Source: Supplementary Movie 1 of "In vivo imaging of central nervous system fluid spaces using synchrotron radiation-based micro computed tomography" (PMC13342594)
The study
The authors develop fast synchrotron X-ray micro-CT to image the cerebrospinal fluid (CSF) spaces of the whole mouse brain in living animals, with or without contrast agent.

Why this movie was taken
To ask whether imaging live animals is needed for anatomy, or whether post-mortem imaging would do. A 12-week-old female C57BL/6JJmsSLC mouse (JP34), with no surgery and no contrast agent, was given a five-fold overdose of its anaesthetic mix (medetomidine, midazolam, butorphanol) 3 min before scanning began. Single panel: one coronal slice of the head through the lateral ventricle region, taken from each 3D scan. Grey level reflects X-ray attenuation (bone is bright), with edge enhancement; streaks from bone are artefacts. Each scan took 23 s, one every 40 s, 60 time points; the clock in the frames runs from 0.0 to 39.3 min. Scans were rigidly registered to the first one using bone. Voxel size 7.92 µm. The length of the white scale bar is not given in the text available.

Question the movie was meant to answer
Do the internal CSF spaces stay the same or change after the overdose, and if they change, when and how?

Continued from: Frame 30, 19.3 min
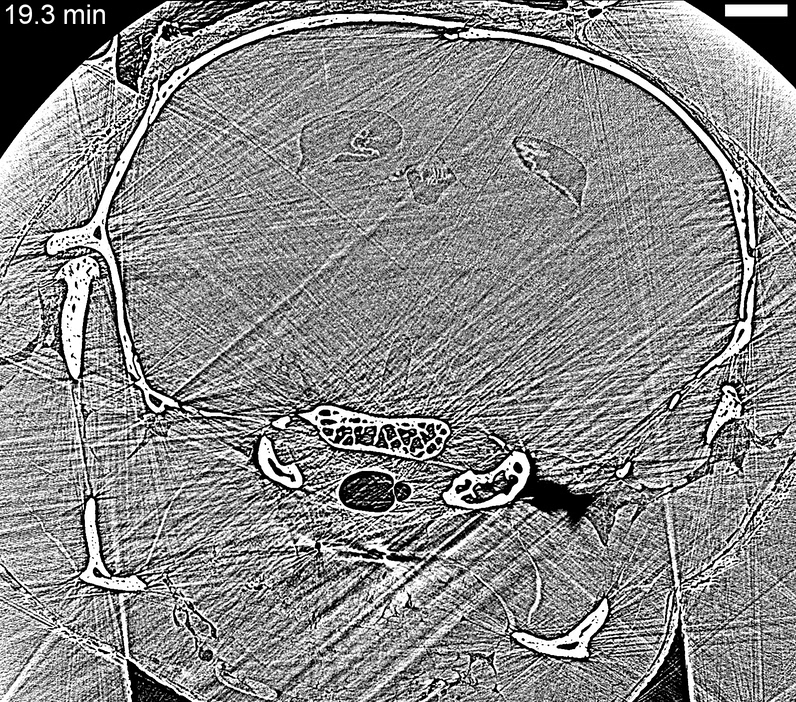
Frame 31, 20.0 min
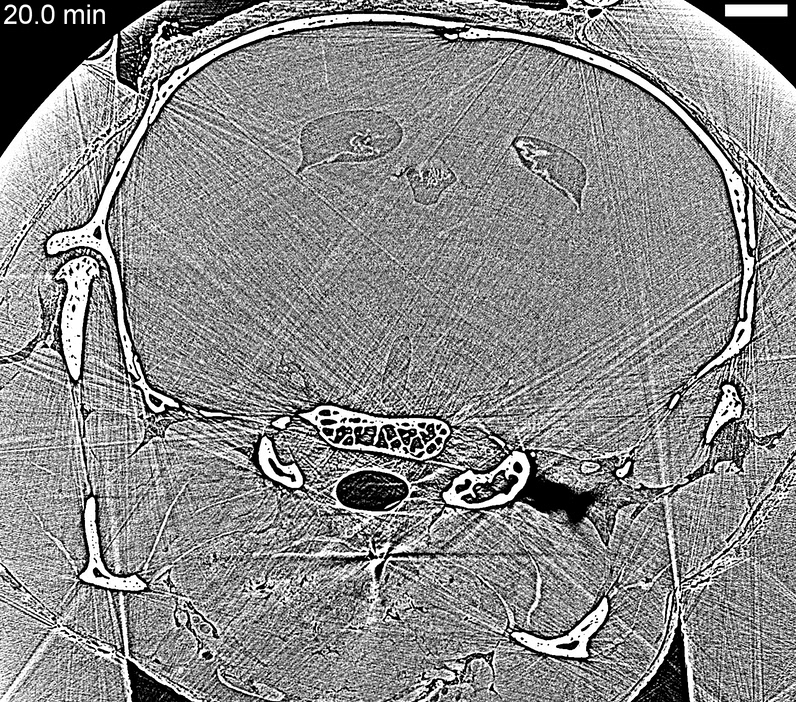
The head has come to rest about 23 min after the overdose, and the internal CSF spaces remain open. Both lateral ventricles now have nearly complete ependymal outlines that overlie those at 19.3 min, each with its choroid plexus, and the wider one keeps its starting area. The dorsal third ventricle is sharply outlined beneath its plexus, which makes the higher floor seen at 19.3 min more secure: its cross-section is about 5% smaller than before the movements, while the skull bones line up. The first loss of CSF therefore probably occurred here, during or just after the movements. A narrow, elongated outline on the midline above the skull base is probably the ventral third ventricle, between the two halves of the hypothalamus. It was already faintly present in the early scans and is not newly opened.

The throat settles while the bones hold their positions. The nasopharynx and its side pocket become one oval of similar total width, so a thin film of secretion between them probably broke or shifted. Below, the air slit shrinks to a small star-shaped gap as tongue and palate meet. This fits slack tissue or a pause between gasps; one still scan cannot show that breathing has ended.

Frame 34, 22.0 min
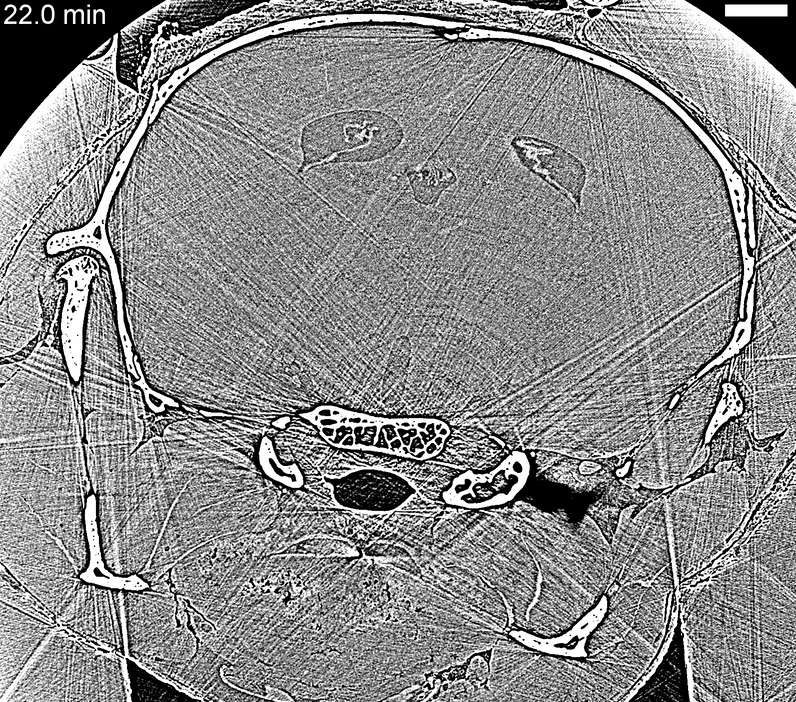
The brain's fluid chambers change little to about 25 min after the overdose, while the throat slowly settles. Both lateral ventricles keep outlines that nearly overlie those at 20.0 min, and they drift back toward their positions at the start. The dorsal third ventricle keeps its outlined pouch at its slightly reduced size, so swelling tissue has drawn little further CSF from it. The presumed ventral third ventricle persists faintly. The choroid plexus in the wider ventricle bends into a different loop inside an almost unchanged chamber; the plexus floats freely, so a small shift in the fluid would do this.

Below, the nasopharynx widens step by step from an oval to a lens with pointed corners, and the star-shaped gap between tongue and palate shrinks almost to nothing, leaving thin curved seams that probably hold saliva. The bones stay still, and the jaw muscles now match from scan to scan better than at any earlier time. Agonal movements have therefore probably ended, and breathing movement with them. This slow settling fits relaxed tissue under gravity and surface tension better than gasping. A weak gasp between scans, or a feeble heartbeat, cannot be excluded.

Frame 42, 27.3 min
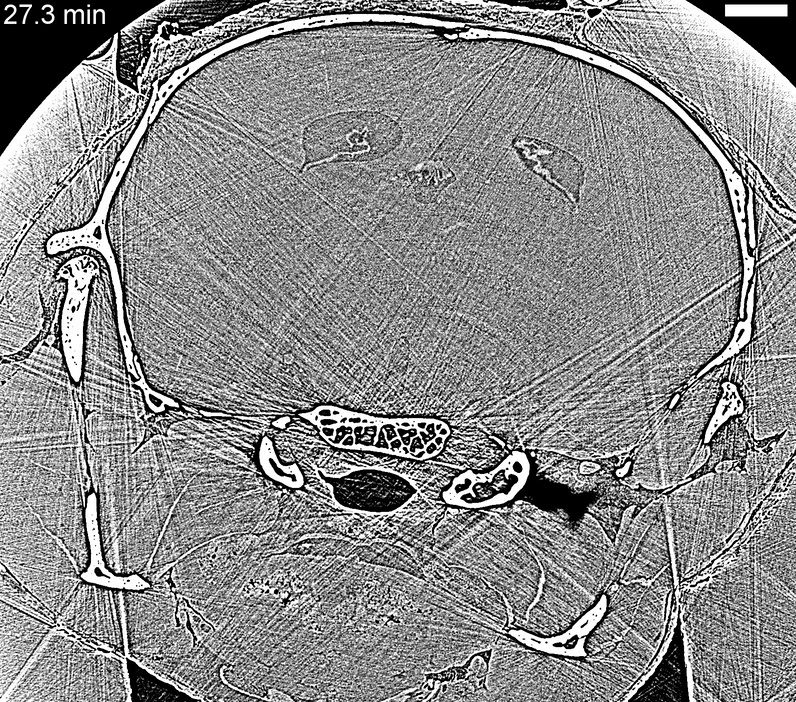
The brain's internal CSF spaces are now shrinking together, about 30 min after the overdose. The dorsal third ventricle keeps its pouch, but its floor and side walls have closed in and its cross-section is about 14% smaller than at the start, compared with about 6% at 22.0 min. The narrower lateral ventricle has lost roughly a tenth of its area and the wider one about 4%, mostly as its outer wall moves inward. The bones stay sharp and aligned, so head movement is a poor explanation. Swelling neurons and glia are probably displacing CSF or drawing it into the tissue. In other work, brain water content rises within 15 min of ischaemia as CSF enters (PMC11163777). Slow tissue movement through the slice could add to the change. The ependymal outlines also fade, and the wider ventricle's plexus folds into a smaller loop.

Between tongue and palate, the air gap closes by 24.6 min, briefly reopens at 25.3 min, then closes again as a lens of intermediate attenuation, probably saliva or mucus, fills the seam. That reopening corrects my one-way settling at 22.0 min; a shifting bubble or a feeble gasp could cause it.

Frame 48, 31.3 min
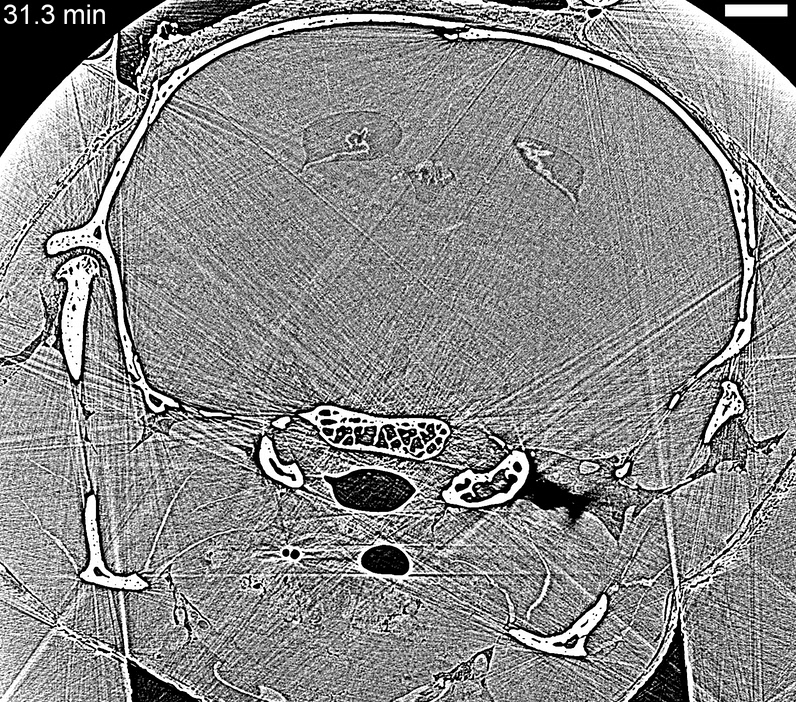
Gas is gathering between the tongue and palate about 34 min after the overdose, while the brain's CSF chambers continue to shrink slowly. A small bubble forms in the saliva- or mucus-filled seam by 28.6 min and enlarges into a smooth oval, quickly at first and then more slowly. From about 30 min, smaller bubbles appear to one side, ending as a pair. The rounded outlines fit surface tension around trapped gas. The skull, jaw and nasopharynx hardly move, so air is probably creeping in from the mouth or lower airway through slack tissue. This makes a shifting bubble likelier than a gasp for the reopening at 25.3 min. Gas production by the X-ray dose is possible but less likely, as no bubbles appear in the brain.

The wider lateral ventricle is now about 7% smaller in cross-section than at the start, compared with 4% at 27.3 min, and the narrower one about 15% smaller. The dorsal third ventricle keeps a fainter pouch, reduced by about the same 15%. The walls move too little between neighbouring scans to notice, but always inward, as expected if swelling tissue keeps taking up or displacing CSF. The choroid plexus keeps its place.

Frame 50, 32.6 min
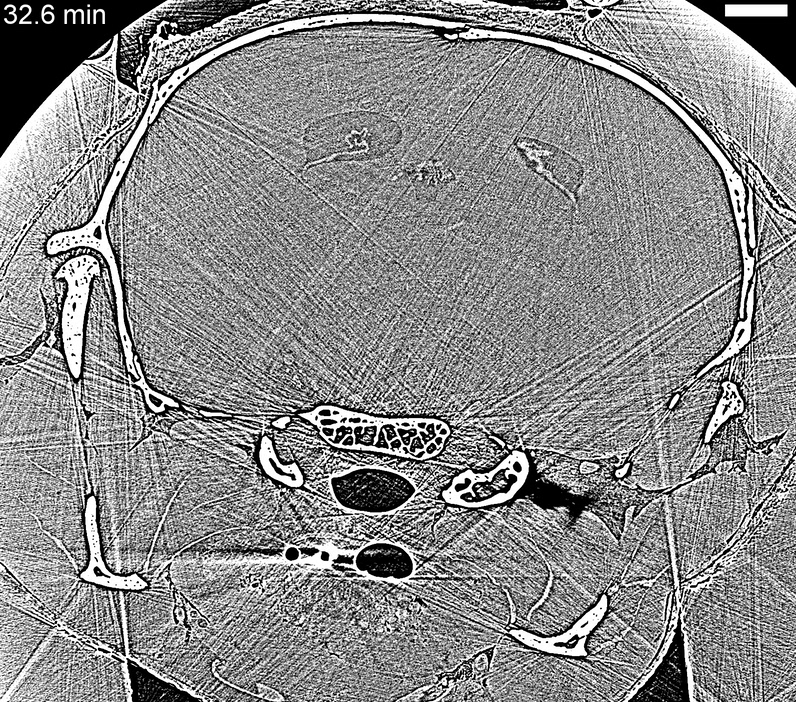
The gas trapped between tongue and palate rearranges quickly about 36 min after the overdose, while the brain's CSF chambers change too slowly to see over this short interval. Of the paired small bubbles, one shrinks to a speck by 32.0 min as its neighbour grows, and only a single, larger bubble remains at 32.6 min. Surface tension gives smaller bubbles higher internal pressure, so gas probably passed into the larger one or their film broke, though drift through the slice is possible. A new small bubble appears between it and the main air space, which becomes flatter with a scalloped floor. Streaks between them suggest the gas moved during the 23 s scan. The bones stay sharp, so this needs no gasp. The nasopharynx also loses one of its pointed corners, probably as its wet lining resettles.

The lateral ependymal outlines and choroid plexus keep nearly the same positions, slightly fainter in the wider ventricle. The dorsal third ventricle keeps a faint, reduced pouch beneath its plexus. Nothing here suggests that the slow loss of CSF has stopped: a change of less than 1% per scan would be lost in the noise.

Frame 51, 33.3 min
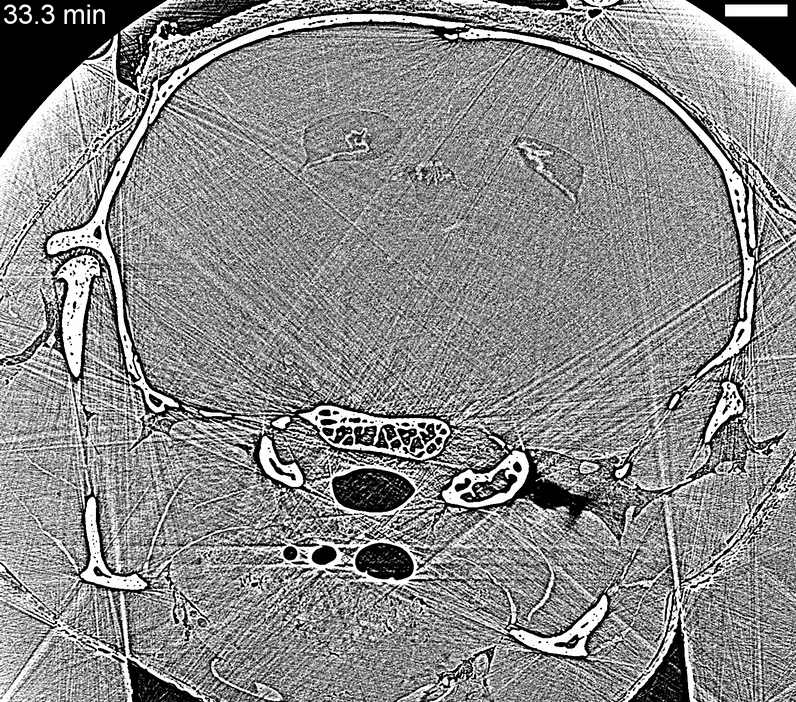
Gas is still collecting between the tongue and palate about 36 min after the overdose, while the brain's CSF chambers show no abrupt change. The small bubble that appeared in the middle of the row at 32.6 min is now a smooth oval about three times larger in area, and the streaks around it have mostly cleared. It was therefore probably forming during the previous scan and has since settled, with surface tension rounding its wet wall. Neither the outer bubble nor the main air space shrinks to match, and the main space becomes slightly larger, so this gas was probably not simply taken from its neighbours in this slice. More likely it crept along the saliva- or mucus-filled seam from in front or behind. The skull, jaw and nasopharynx barely move, so a gasp is not needed.

Both lateral ventricles keep their ependymal outlines and choroid plexus, the wider one as traceable as before. Over a single 40 s step its boundary moves less than can be measured, so this scan neither adds to nor contradicts the slow shrinkage seen since about 22 min. The dorsal third ventricle's pouch is faint but still present.

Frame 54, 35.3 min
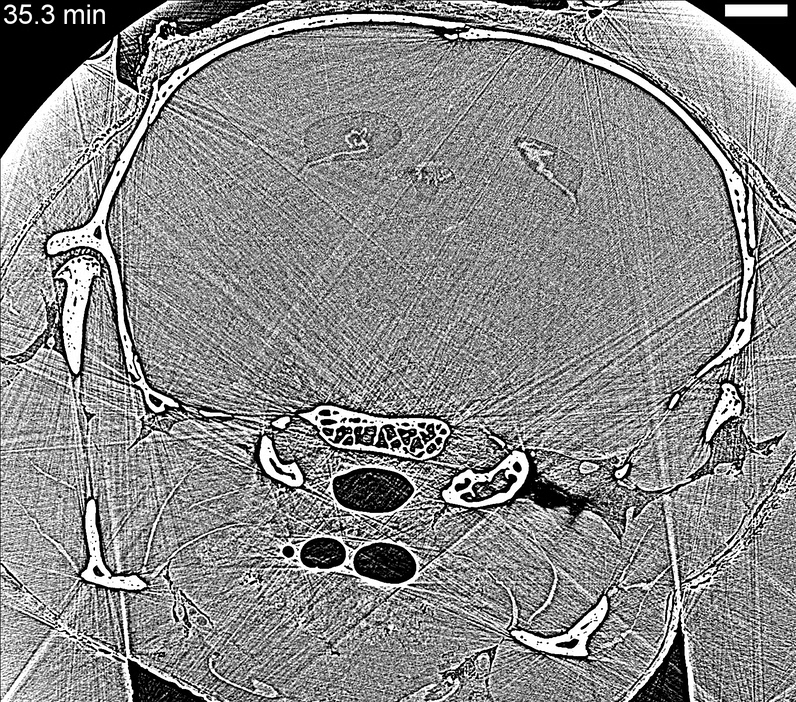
Gas keeps entering the seam between tongue and palate about 38 min after the overdose, while the brain's CSF chambers go on shrinking slowly and independently of it. The middle bubble widens in each scan, by less each time, until its area is a little over half that of the main air space. That space also grows slightly and its scalloped floor smooths out, as surface tension rounds the wet wall. Only the small outer bubble shrinks, and it holds far too little gas to supply the others. This strengthens the view that gas is creeping in from in front of or behind the slice. Gas may also pass from the outer bubble, where pressure should be higher, into its larger neighbour. The still skull, jaw and nasopharynx give no sign of a gasp.

The wider lateral ventricle is now about a tenth smaller in cross-section than at the start, and the narrower one and the dorsal third ventricle about a fifth to a quarter smaller. Their walls have closed in around plexus tufts that hardly move, which fits swelling tissue displacing or absorbing CSF better than a sideways shift of the whole brain. The outlines are also fainter.

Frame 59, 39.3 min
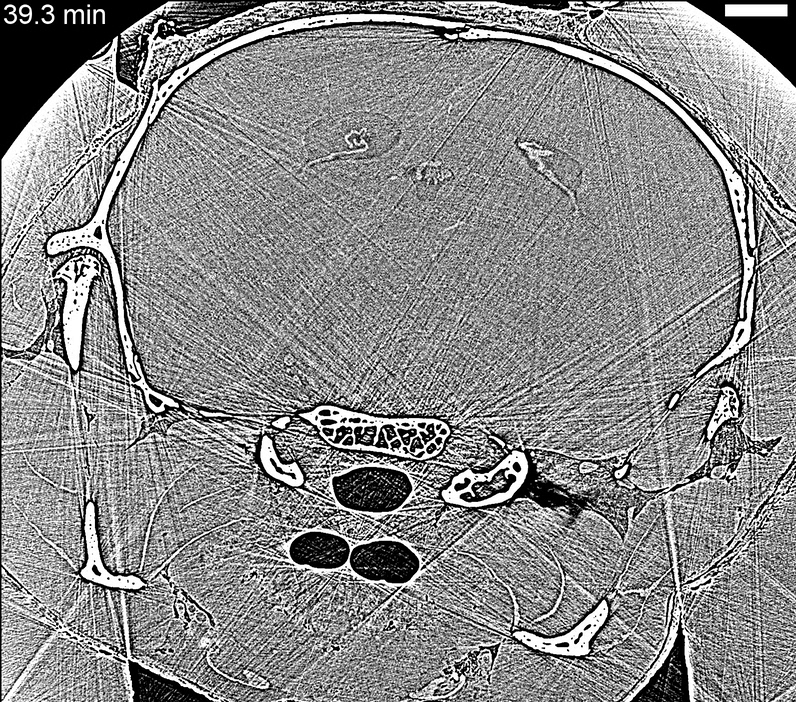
The lateral ventricles are still open but clearly smaller about 42 min after the overdose, when scanning ends. In this slice the narrower ventricle and the dorsal third ventricle have each lost about a quarter of their starting cross-section, and the wider ventricle about a tenth. The third ventricle is reduced to a narrow, faint pouch beneath its plexus, and the narrower ventricle's pointed lower end has closed to a thin line. Most of this loss came after the head fell still, slowly and without a visible step. Swelling neurons and glia have probably drawn in or displaced the CSF, as expected once ion pumps fail without perfusion; in other work CSF enters brain tissue early in ischaemia and after death (PMC11163777). A slow shift of the brain through the slice could contribute. The fainter ependymal outlines do not explain the change, because the walls have moved.

In the seam between tongue and palate, the small outer bubble shrinks to a speck by 36.6 min and is gone by 37.3 min, probably losing gas to its lower-pressure neighbour and leaving a bright spot of fluid that then fades. The middle bubble keeps widening until only a thin liquid film separates it from the main space. The jaw joints shift slightly, probably as slack muscle settles, with no sign of a gasp.

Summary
Brain tissue, blood and CSF share a rigid skull, so swelling cells must take water or space from another compartment. Living choroid plexus secretes CSF and depends on perfusion and ion pumps, which the overdose should progressively disable.

About 3 min after the overdose (clock 0.0), both lateral ventricles and the dorsal third ventricle were open beneath or around their plexus. Through 13.3 min the wider lateral ventricle and the third ventricle kept their areas to within about 1%, although both lateral ventricles moved slightly outward. Between 14.0 and 18.6 min, head, jaw, palate and tongue moved repeatedly, probably through agonal gasps, and largely hid the ventricles. All reappeared by 19.3 min, with the third ventricle about 5% smaller. From about 22 min the head was still and the chambers shrank slowly to the end. From 28.6 min, gas bubbles formed and grew between tongue and palate.

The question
The internal CSF spaces change: they stay open but shrink. The third ventricle fell to about 86% of its starting cross-section by 27.3 min and about 74% by the end. The narrower lateral ventricle also lost about a quarter and the wider one about a tenth. The third ventricle lost fluid first, across the movements; the wider lateral ventricle shrank mainly after 22 min. The skull bones stayed aligned throughout, so registration error does not explain it, though a slow slip of the brain through the slice could contribute. Swelling cells probably absorbed or displaced the CSF. Because each step is below 1%, neighbouring scans look unchanged. Post-mortem imaging would therefore underestimate living ventricular size, and increasingly so with delay. This rests on one slice of one mouse, without a pre-overdose scan or heartbeat record.

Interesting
1. Shrinkage begins around the end of the movements. Soft-tissue blur grew from about 5 to 13 min, the head then jerked, and after about 22 min jaw muscle was steadier than at any earlier time. Breathing and circulation may have failed at 14 to 20 min, with ischaemic depolarization and CSF uptake following. Moderately sure; slack tissue or holder slip could contribute. Record ECG, airflow and cortical DC potential during scanning.

2. The ependymal outlines fade to about 35–60% of their starting contrast along free walls while the bones stay sharp. Water and ion exchange may be reducing the density difference between CSF and brain, or the walls may be tilting as they close in. Low confidence. Segment the full 3D scans, measure attenuation on both sides of the wall, and compare with diffusion MRI of cell swelling.

3. The plexus changes shape, and early on it fades in one lateral ventricle while becoming more distinct in the other. Draining blood should affect both sides alike. In the same study, plexus in a living mouse also drifts slowly, so this movement is not specific to dying. Moderate confidence. Track plexus volume in 3D with an intravascular contrast agent and arterial pressure recording.

